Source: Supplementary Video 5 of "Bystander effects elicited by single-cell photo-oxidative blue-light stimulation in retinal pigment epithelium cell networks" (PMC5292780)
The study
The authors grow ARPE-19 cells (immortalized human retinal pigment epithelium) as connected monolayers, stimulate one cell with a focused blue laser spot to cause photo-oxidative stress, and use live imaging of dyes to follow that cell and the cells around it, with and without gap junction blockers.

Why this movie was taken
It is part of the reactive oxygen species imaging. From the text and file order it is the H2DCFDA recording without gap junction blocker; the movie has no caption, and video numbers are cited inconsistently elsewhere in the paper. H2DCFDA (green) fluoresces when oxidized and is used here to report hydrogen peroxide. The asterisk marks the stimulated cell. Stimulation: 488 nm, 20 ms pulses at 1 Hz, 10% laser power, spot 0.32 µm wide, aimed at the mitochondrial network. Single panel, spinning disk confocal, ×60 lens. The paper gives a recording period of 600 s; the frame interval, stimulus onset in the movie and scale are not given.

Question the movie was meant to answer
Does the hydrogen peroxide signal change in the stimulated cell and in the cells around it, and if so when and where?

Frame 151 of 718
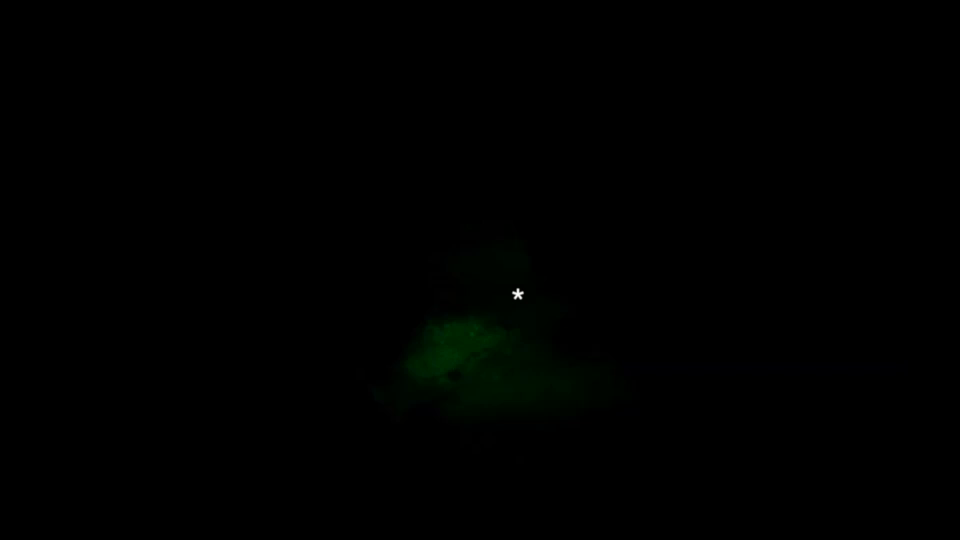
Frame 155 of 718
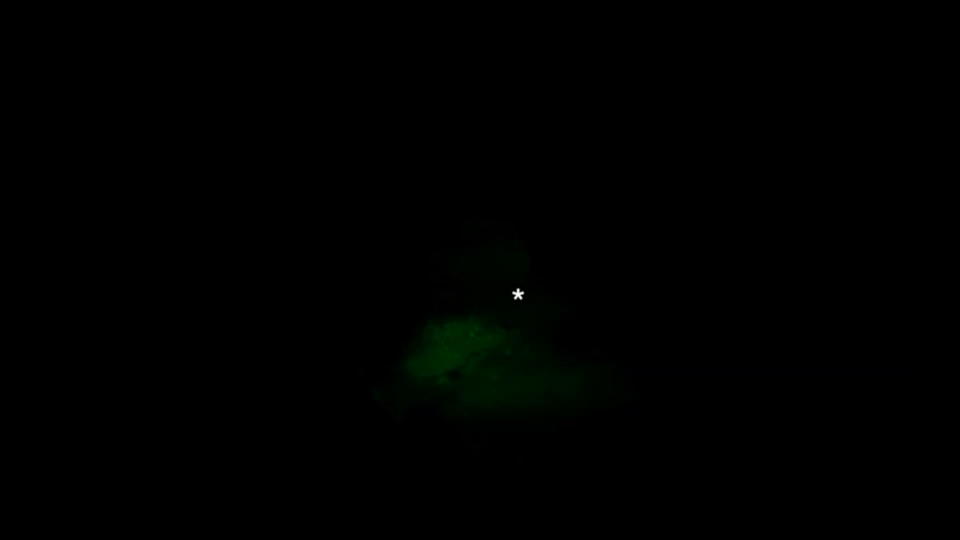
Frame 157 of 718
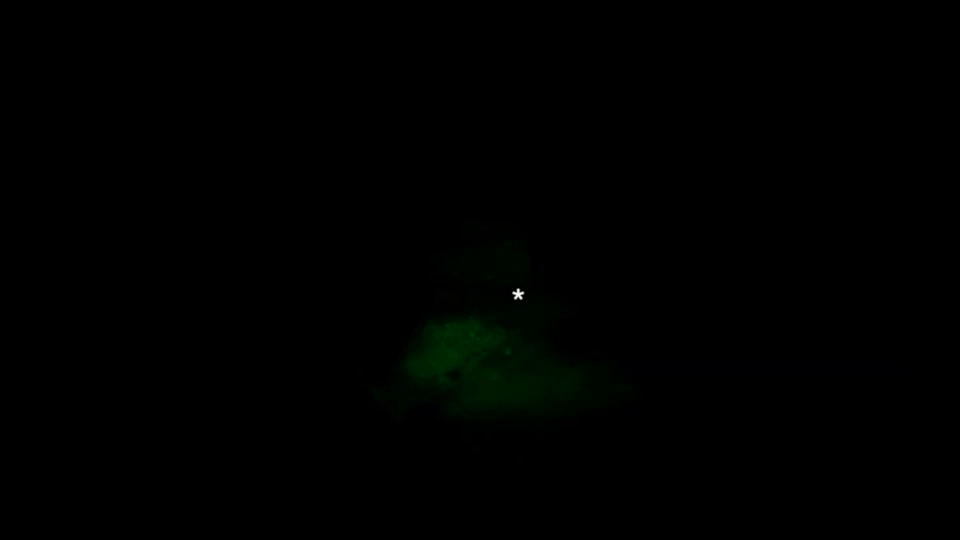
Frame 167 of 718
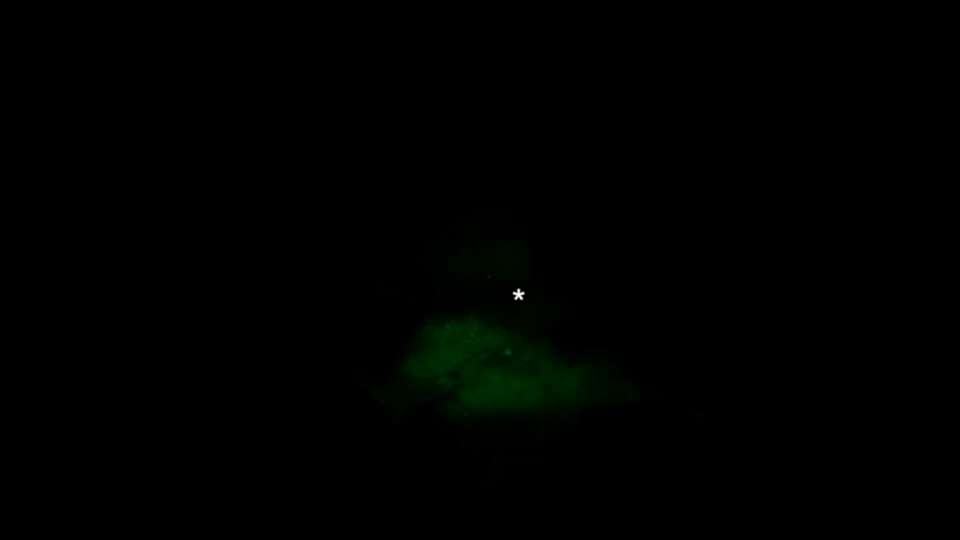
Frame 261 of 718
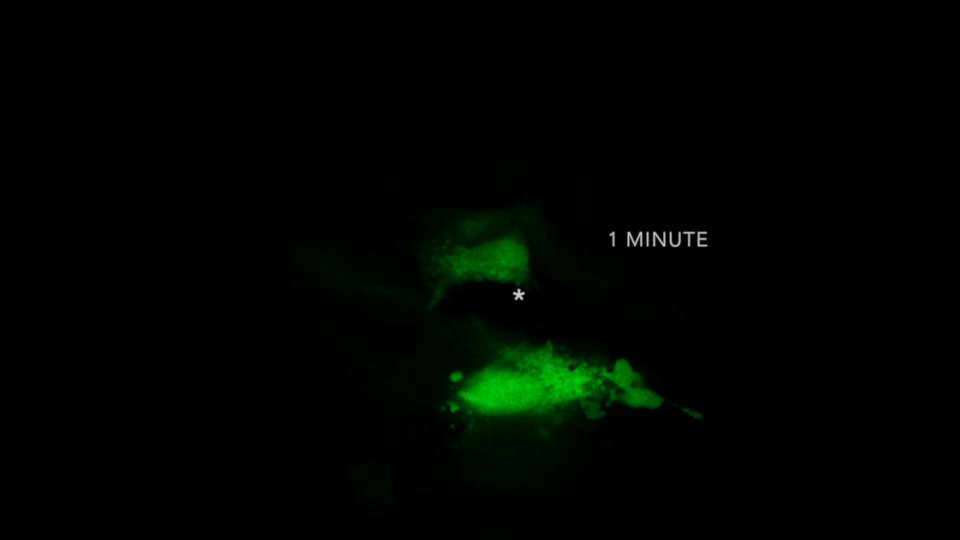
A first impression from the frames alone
Rise followed by dye loss moves through three adjacent regions in turn, slowing at each step, and only on one side of the stimulated site. By the earlier notes, the oval under the asterisk lights at about frame 95 and is mostly faded by 151. In the frames shown, the granular region is bright at 151-167 and nearly gone by 248-264. The lower cell climbs from 157 to about 264, then fades steadily to the end. The cell just above the asterisk borders the same dark area and brightens from 167, but it plateaus and keeps its dye. DCF formation is essentially irreversible, so each loss means leak, export, bleaching or spent probe. A loss that follows the rise from region to region could be injury passing between cells (a lethal bystander effect), while other neighbours receive a sublethal dose. The directional bias and progressive slowing are not explained by the background. The first two regions may be one cell.

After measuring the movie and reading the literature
Cells beside a light-damaged cell lose dye
After one retinal pigment cell is hit with blue light, that cell and the two regions that brighten next lose their oxidation dye one after another, and one neighbour swells with surface bubbles within about a minute, but the paper already plots the dye loss and the only comparable recording does not show a one-sided relay.

The tests that would decide this are missing: H2DCFDA was not paired with a membrane-impermeant dye or a bleaching control, and there is one field per condition. The paper's own death assay also speaks against prompt neighbour death, staying near 0% until 12 h, although it counted condensed nuclei and could miss one or two leaky cells.

What is seen is clear. The oxidized dye should mark a cell as long as the cell retains it. Three of three named regions brighten and then lose it: the oval under the asterisk (peak frame 109, half gone by 135), the granular region (167, 221) and the lower cell (about 275, about 460). The upper cell keeps 91% of its peak, and five other regions keep at least 90%. Decay slows from about 13 to 34 to 134-184 s. The oval and granular region may be one cell, leaving two steps.

Imaging bleach is not the main cause: decay differs about tenfold within the same frames, and a small round body beside the lower cell fades three times more slowly than the cell.

One cell, the lower one, also grows blebs from about a minute after the inferred onset. One enlarges from 80 to 701 pixels with a threshold that ignores brightness. This suggests acute injury but does not prove leak or death. No comparable blebs were seen in the upper cell or in Video 6.

The serial, one-sided relay is not supported. In Video 6, with gap junction blocker, the stimulated cell goes dark, but regions on several sides brighten together; 4 of 7 fall below 0.90, the lowest to 0.58. A central source with unequal exposure gives the same order.

The main rival is the stimulus itself, delivered by the photobleaching unit every second, which could drain the target and coupled cells. It fits fast loss at the spot and smaller loss with blocker. Inside the lower cell, loss is not faster near the spot, but that test is weak. Export is possible, since DCF crosses membranes, though probenecid was present.

The paper already plots the rises and falls in Figure 2b, while its text says the signal continued to rise. The nearest independent paper I opened, PMC3402439, shows dead bystanders ringed by oxidized live ones at 3 h.

Verdict: the observation is real and largely plotted; loss probably mixes injury and stimulus bleaching; the lethal relay is unproven. The leftover lead is one blebbing neighbour, to be tested with propidium iodide in many fields.

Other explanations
1. Bleaching by the stimulating laser, draining dye from coupled cells (about 25%). For: the stimulus is the photobleaching unit, 488 nm, 38 kW/cm2, 1 Hz; loss is fastest at the spot; neighbour loss is smaller with blocker. Against: inside the lower cell, blocks nearest the spot lose dye no faster (k 0.0041 at 60-80 px, 0.0050 at 95-140 px; 96 blocks, rho +0.28). That test is weak, because dye mixes quickly inside a cell. It does not explain blebs. It may explain much of the stimulated cell's own loss.
2. Uniform imaging bleach as main cause (under 5%). Decay differs about tenfold among regions in the same frames; the round body bounds it near 0.0016 per frame if sealed and making no new dye.
3. Export or passive leak without injury (about 12%). DCF is poorly retained in hepatocytes and crosses liposome membranes, but about half lost in 20 min is slower, and other cells here keep dye.
4. Shape, focus or overlap (about 8%). The lower cell changes shape and neighbours overlap it; the field does not shift, and the dark gap persists.
5. Sub-question: oval and granular region are one cell (about 25%). The oval is roughly nucleus-sized. Against: 36 frames (about 24 s) between half-rises is slow for dye in one cell, Figure 2b has a separate primary-cell curve of that shape, and the text calls the stimulated nucleus negative. If they are one cell, the sequence has only two steps.
6. Direct light on the lower cell: overlap in the culture means stray or out-of-focus exposure is not excluded; untested.

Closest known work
PMC5292780 (source, opened): plots the rise and fall without comment; reports condensed-nucleus death of neighbours by 16-20 h, prevented by gap junction block.
PMC3402439 (opened), nearest independent paper: local photodynamic insult in endothelial monolayers; dead propidium-positive bystanders beside the lit area, then live cells with high DCF falling with distance; carbenoxolone lowered DCF. Same layout; differs in photosensitizer, multicellular target and 3 h readout. Left over here: dye loss followed live over minutes around one stimulated cell, and blebbing of 1 neighbour.
PMC5680572 (opened, passages): authors' summary; radial, long-lasting ROS; nothing on dye loss in the passages read.
PMC8147027 (opened, passages): DCF leaves hepatocytes and crosses liposome membranes, so loss need not mean injury.
PMC4496347 (opened, keyword search only): single-cell photosensitizer activation triggers bystander apoptosis; no relevant match for blebs, leak or calcein.
PMC6829494, PMC8533914, PMC11947162 (abstracts only): bystander killing by photosensitizers; ferroptosis spreading between touching cells.

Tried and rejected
Saturation as the cause of the upper-cell plateau: not saturated. Uniform imaging bleach: rejected by tenfold different decay times and the round body. Bleb growth as a mere brightness effect: rejected, growth persists with a threshold tied to each bleb's own brightness. Stimulus-bleach gradient inside the lower cell: none in the predicted direction, weak test. Dye moving to neighbours by mass balance: total rises 157 to 659 (f231-711) while the lower cell falls, so new oxidation swamps it. One-sided relay as a rule: not in Video 6, where regions on several sides half-rise at f195-245. CellRox Green as a leak control: DNA-bound, cannot test leak. Video 4 is calcium/mitochondria.

